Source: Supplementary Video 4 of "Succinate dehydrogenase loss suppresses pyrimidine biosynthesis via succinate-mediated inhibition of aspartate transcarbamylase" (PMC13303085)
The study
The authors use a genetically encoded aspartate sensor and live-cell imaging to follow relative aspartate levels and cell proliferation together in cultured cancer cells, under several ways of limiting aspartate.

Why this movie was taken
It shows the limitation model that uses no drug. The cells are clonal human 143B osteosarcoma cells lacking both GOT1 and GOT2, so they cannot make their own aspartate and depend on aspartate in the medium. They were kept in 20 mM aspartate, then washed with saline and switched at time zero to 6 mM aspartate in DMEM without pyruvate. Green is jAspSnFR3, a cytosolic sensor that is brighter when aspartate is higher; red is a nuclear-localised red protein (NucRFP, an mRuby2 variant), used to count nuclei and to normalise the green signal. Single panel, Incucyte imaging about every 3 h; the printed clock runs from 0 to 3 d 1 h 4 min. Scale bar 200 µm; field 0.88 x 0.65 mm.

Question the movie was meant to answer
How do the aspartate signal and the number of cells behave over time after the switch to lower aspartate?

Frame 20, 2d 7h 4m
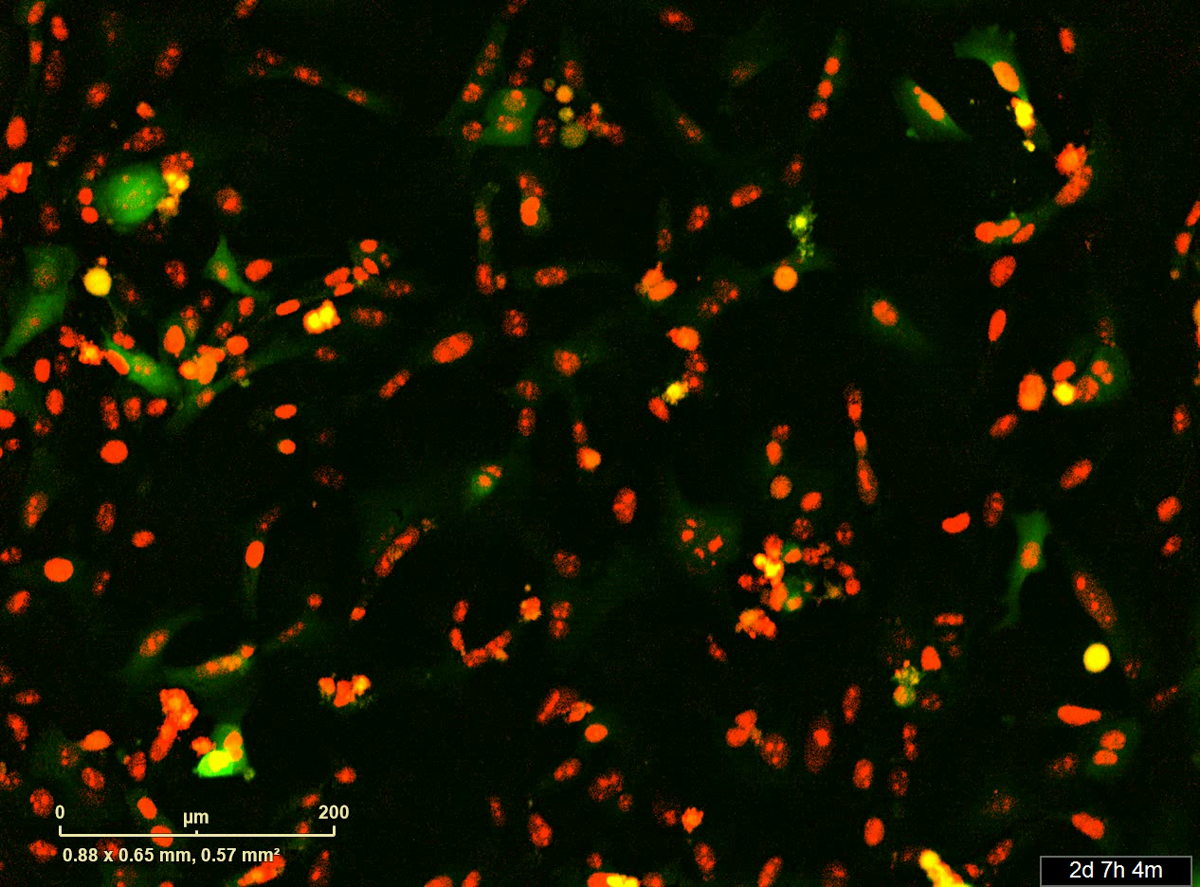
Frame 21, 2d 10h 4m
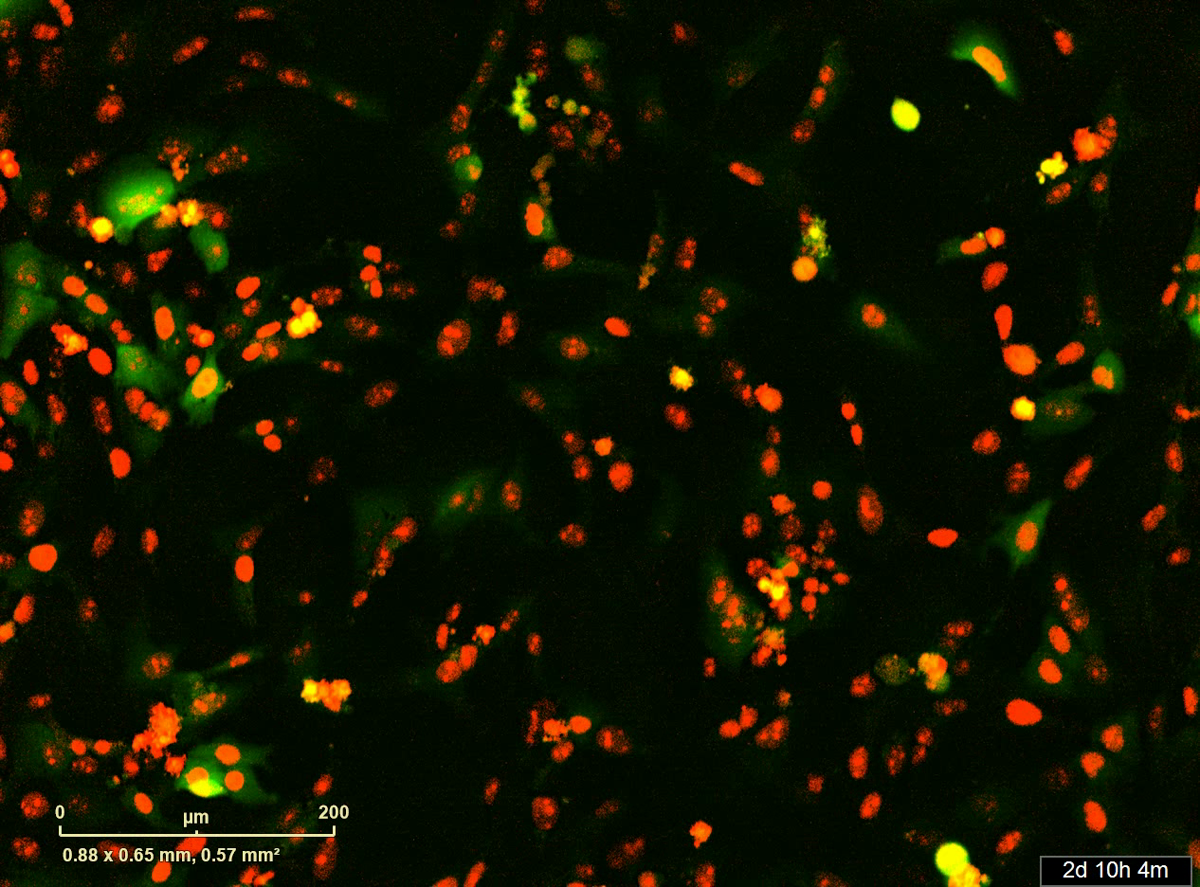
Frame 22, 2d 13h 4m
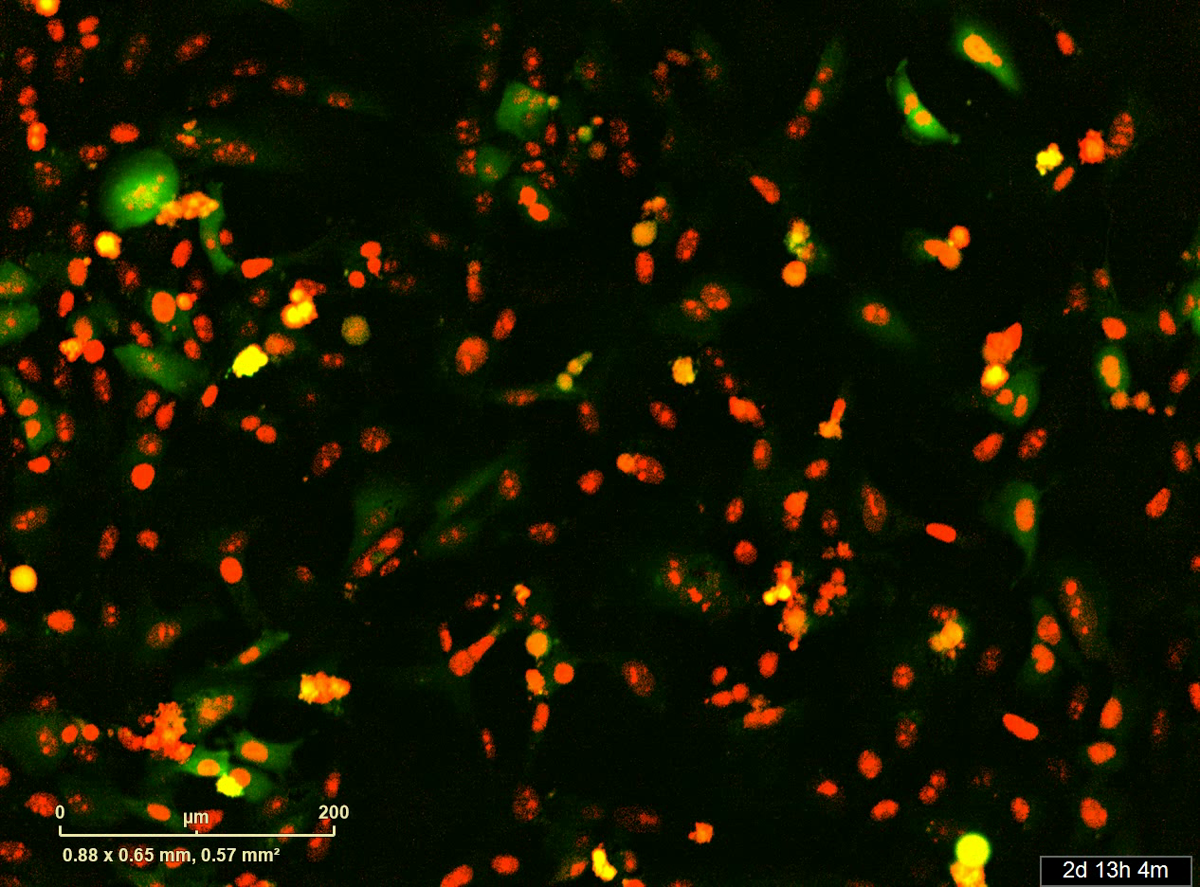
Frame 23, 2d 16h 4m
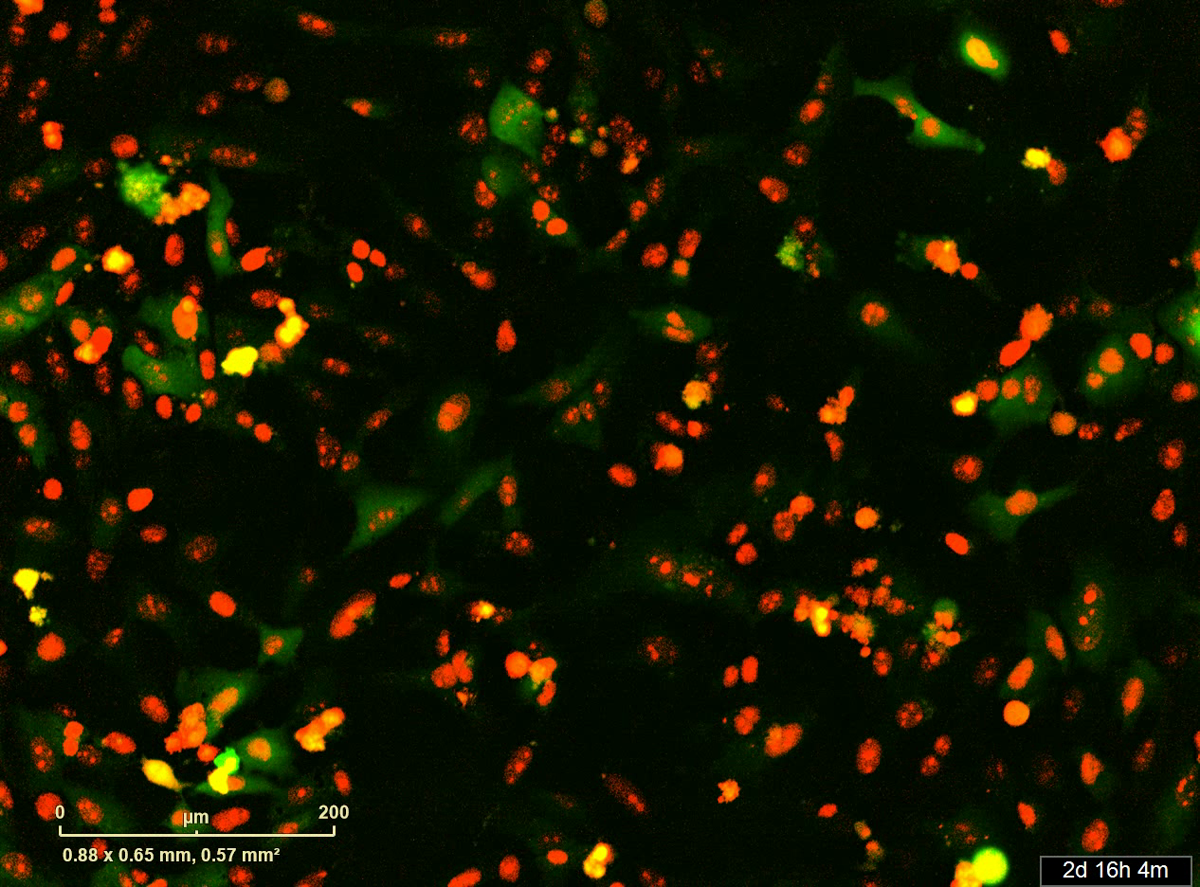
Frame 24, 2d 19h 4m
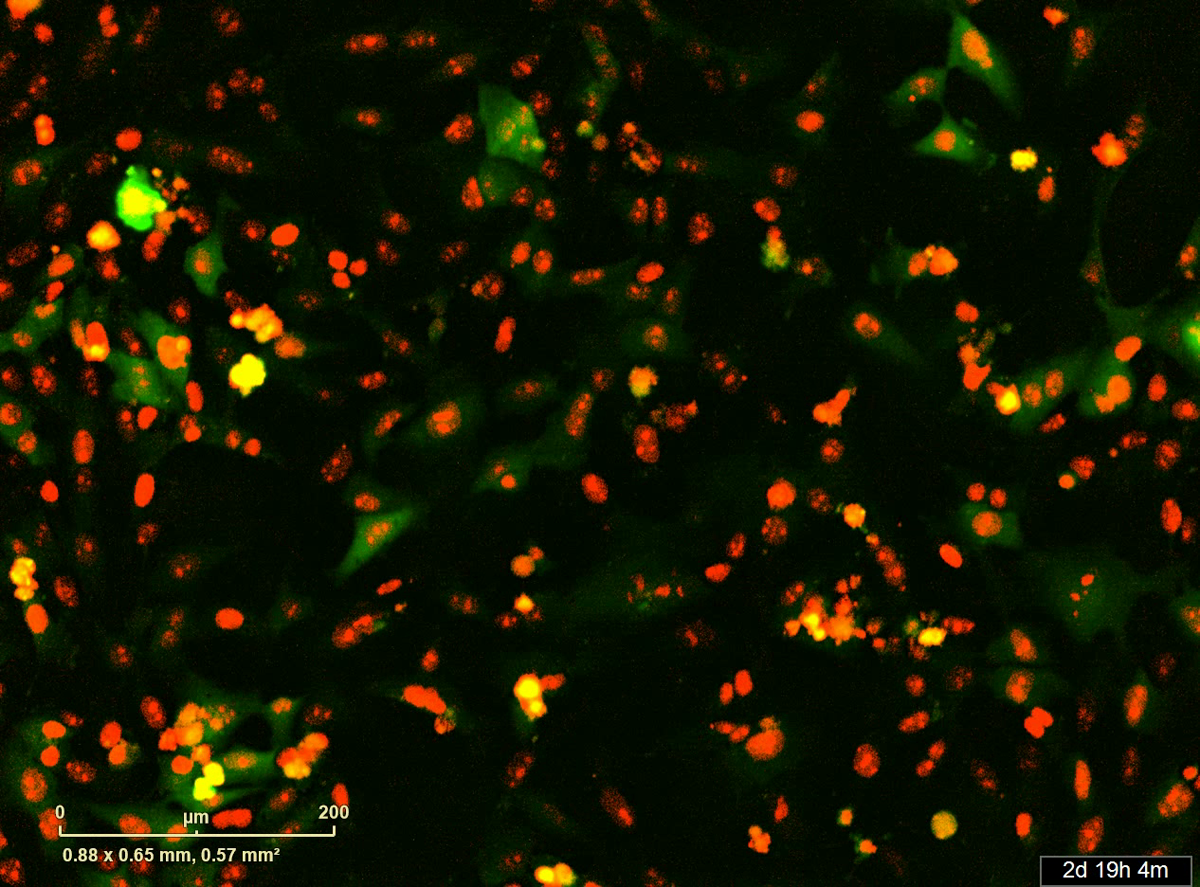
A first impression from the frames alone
A spread cell seems to regain jAspSnFR3 signal in place, without rounding. Seen: a broad cytoplasm barely visible at about 55 h becomes clearer at 61 h, then a distinct triangular and later polygonal sensor-bright cell at 64-70 h while still spread. Most brightenings in this movie accompany contraction, so thickness explains them; here it explains less. The cell also lies beside open space, not inside the densest remains. Inference: some cells may refill their aspartate pool at constant 6 mM, through better import, lower use or slower growth. Higher sensor expression and mild retraction remain possible, and identity across 3 h gaps is probable, not certain.

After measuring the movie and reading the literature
One starved cell brightens without shrinking
A flat cancer cell kept short of aspartate brightens several-fold in its aspartate sensor over a day without shrinking, but its red reference protein brightens too, so only part of the gain can be read as aspartate.

The first reader saw a flat cell regain aspartate-sensor signal without rounding up. For the one cell tracked, that holds. It can be followed from about 49 to 73 h by vacuoles in its cytoplasm and by the pattern of bright bodies in its nucleus. From frame 20 its footprint stays between about 3,550 and 4,350 pixels while green light summed over it climbs from 50 to 230 thousand counts, unsaturated. Gathering the same sensor into a smaller area cannot produce that. Background barely shifts, and the last frame is a repeat.

The cause is untested: no aspartate-insensitive cytosolic reference, raw image or phase image of this cell is available. The nuclear red protein is the only reference. In this cell it dims until frame 21, then rises about ten-fold, or four-fold after allowing for clipped pixels. Through the main brightening, frames 22 to 26, green over red falls from about 3.1 to 2.3. It still ends 1.5 to 1.8 times above frames 18 and 19, and moving or resizing the nuclear outline does not remove this. So both reporters return, with a smaller gain per reference that may be aspartate. Optical thickening and display clipping remain rivals.

Several measurements go against making the joint rise general. In three other hand-picked patches with late bright cells, green outpaced red in all three, and it also did in the box around this cell. Changes in green and red across the field are uncorrelated, in a noisy test that did not recover this cell. Whole-field green over red rises 1.38-fold from its minimum. These favour some real refilling in the population, though patches were chosen for brightness and hold changing sets of cells. In the Atpenin movie spread cells brighten strongly; in rotenone, cytoplasm around nuclei stays dark.

The paper already reports a marginal late increase per well and compares it with Atpenin. Its figure images were not supplied, so I rely on text and legends; the supplement holds only guide and primer tables. Uneven single-cell recovery of a reporter in lasting amino-acid shortage is known for arginine, and aspartate rises when its use is blocked by cycloheximide. What is left is one cell, of one tracked, in which sensor and reference both return without shrinkage: green brightening alone should not be read as aspartate. Per-cell green-to-red tracking in raw images, with an aspartate-insensitive cytosolic green protein, would decide it.

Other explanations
1. Aspartate refilling as the main cause (first reader), about 30%. For: green doubles in frames 18-21 while red falls; green/red rises in 4 of 4 boxes and 1.38-fold from minimum to end field-wide. Against: in this cell the main brightening, frames 22-26, is matched or exceeded by red.
2. Optical or shape change (focus, thickening, background subtraction clipping dim signal), about 15%. For: a thick limb in frame 26; 34-36% of nuclear pixels near zero in frames 20-21. Against: the footprint sum rises, vacuoles are already resolved in 18-22, median nuclear red across the field does not rise.
3. A brighter cell moved in, about 5%. Against: vacuoles and nuclear pattern carry over.
4. Green bleeding into red: cytoplasm red is 2-11 counts at green 12-53, too small for a nuclear mean near 130.
5. Uptake of debris from the bright neighbouring body in frames 18-22: not excluded; no engulfment seen.

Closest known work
Nearest: PMC7818940 (opened). An arginine-dependent translation sensor in single cells: every starved cell falls, then recovers at widely varying times and sizes, attributed to ASS1 re-expression. Same: uneven single-cell recovery of a reporter in lasting amino-acid shortage. Differs: arginine, and enzyme re-expression, which knockout of GOT1/2 rules out here.
PMC13303085 (opened): same movie, small late rise per well; no single-cell account found.
PMC10942590 (opened): sensor paper; H1299 GOT1/2 DKO reach a steady state about 11 h after withdrawal; green is normalised to red to control for expression.
PMC11870577 (opened): preprint; stable plateau after about 24 h, and cycloheximide raises aspartate, so lower use alone can raise the pool.
PMC5569045, PMC9194872: search abstracts only, not opened; mTORC1 reactivation in prolonged starvation.
Left as new: one aspartate-auxotroph cell whose sensor and reference both return without shrinkage.

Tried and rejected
Contraction alone: rejected, area about constant while the sum rises. Field-wide gain change: not supported. Cell swap: not supported. Field-wide coupling of green and red: not found, by linking (rho 0.07, n=344; chains rho -0.03, n=20) or across nuclei within frames (|rho| at most 0.13). The linker did not recover this cell among its top chains, so it failed its positive control and the null is weak. Other brightening patches: they went against my reading, with green outpacing red in 3 of 3. A dim neighbouring nucleus meant as a control also rose (9.9 to 61.3, then 30.1); identity not secure, so unused, but it means a red rise may not be special to this cell.

